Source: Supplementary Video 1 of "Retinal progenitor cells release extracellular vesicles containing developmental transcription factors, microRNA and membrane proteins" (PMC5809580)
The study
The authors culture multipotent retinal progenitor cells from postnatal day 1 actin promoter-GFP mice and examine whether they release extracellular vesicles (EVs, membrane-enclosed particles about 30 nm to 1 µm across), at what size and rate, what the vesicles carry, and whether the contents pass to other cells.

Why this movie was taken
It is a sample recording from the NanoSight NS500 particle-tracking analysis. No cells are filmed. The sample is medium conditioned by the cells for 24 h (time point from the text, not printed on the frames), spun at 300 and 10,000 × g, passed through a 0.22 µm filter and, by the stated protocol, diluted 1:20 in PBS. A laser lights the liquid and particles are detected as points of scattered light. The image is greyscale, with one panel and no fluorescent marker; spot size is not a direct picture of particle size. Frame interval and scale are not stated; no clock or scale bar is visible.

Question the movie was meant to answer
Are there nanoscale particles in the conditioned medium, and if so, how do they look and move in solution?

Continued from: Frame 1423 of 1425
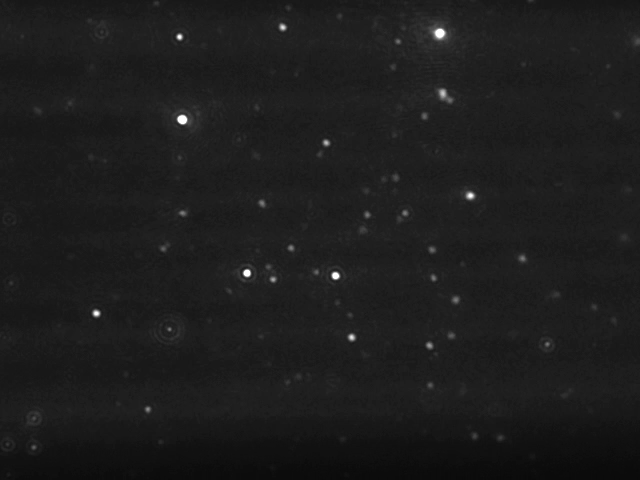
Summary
Retinal progenitor cells are thought to release extracellular vesicles by fusion of multivesicular bodies with the plasma membrane and by budding from it. Here only their cleared, filtered medium remains, and water molecules drive its particles by Brownian motion, faster for smaller ones. Dozens of separate scatterers are present at frame 1 and still dispersed at frame 1423, with no progressive clumping or clearing. They rearrange independently, and their mean squared displacement grows in proportion to time, as free diffusion predicts; they brighten and fade as they probably move in depth. The whole suspension also drifts slowly in one direction from start to finish, about 4–5% of the field width per 100 frames and at much the same rate across the field. Two strong scatterers stand out as single irregular bodies. One can be followed from frame 1 to about frame 760, the other as a ringed patch from about frame 280, as a clear tumbling body from about frame 590, until it fades near frame 1240. Both repeatedly turn, flare and dim while the drift carries them along. Most close encounters end in separation, and no particle visibly releases fragments.

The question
The movie answers this partly. It clearly shows discrete particles in the medium, from frame 1 to frame 1423, and the rearrangement by frame 181 shows them suspended and moving. They appear as points, ringed spots and occasional glaring bodies, and mostly move independently, with the shared drift superimposed throughout. Nanoscale size is supported by the filtration and by such visible diffusion, but not measured here: tracking converts diffusion into diameter through the Stokes–Einstein equation (PMC11477862), which needs the missing scale and frame interval, and spot size and brightness cannot replace them. Nor can scatter identify vesicles or prove that the cells released them; matched unconditioned medium and membrane markers are needed.

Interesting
First, the two tumbling bodies (frames 1–760 and about 590–1240) scatter unevenly as they turn and, with drift removed, diffuse roughly four to ten times more slowly than ordinary particles, so they should be several times larger. If ordinary particles are near 100 nm, such bodies exceed the nominal filter pore and probably formed after filtration. They could be vesicle clusters, protein aggregates or single irregular particles. I am fairly confident they are large and irregular but unsure of their composition. Cryo-electron microscopy, refiltration just before recording, and detergent or protease treatment would help.

Second, particles often come close but part again, some after about 50 frames in company, including near the top (frames 907–958) and beside the tumbling body (frames 1039–1093). This may mean surface charge or adsorbed proteins limit adhesion, or only that contacts are weak and reversible. Confidence is low to moderate, because particles can overlap in projection at different depths. Three-dimensional tracking while varying salt, calcium or surface protein would test it.

Third, scatterers differ widely in brightness throughout, yet among ordinary tracked particles the brighter ones diffuse only slightly more slowly than the dim ones. Depth in the beam or composition may therefore account for more of the spread than size, although several vesicle classes or non-vesicular particles such as lipoproteins remain possible. The variation is certain, its cause is not. Tracking size alongside membrane dye and tetraspanin labels, with detergent controls, would separate these.

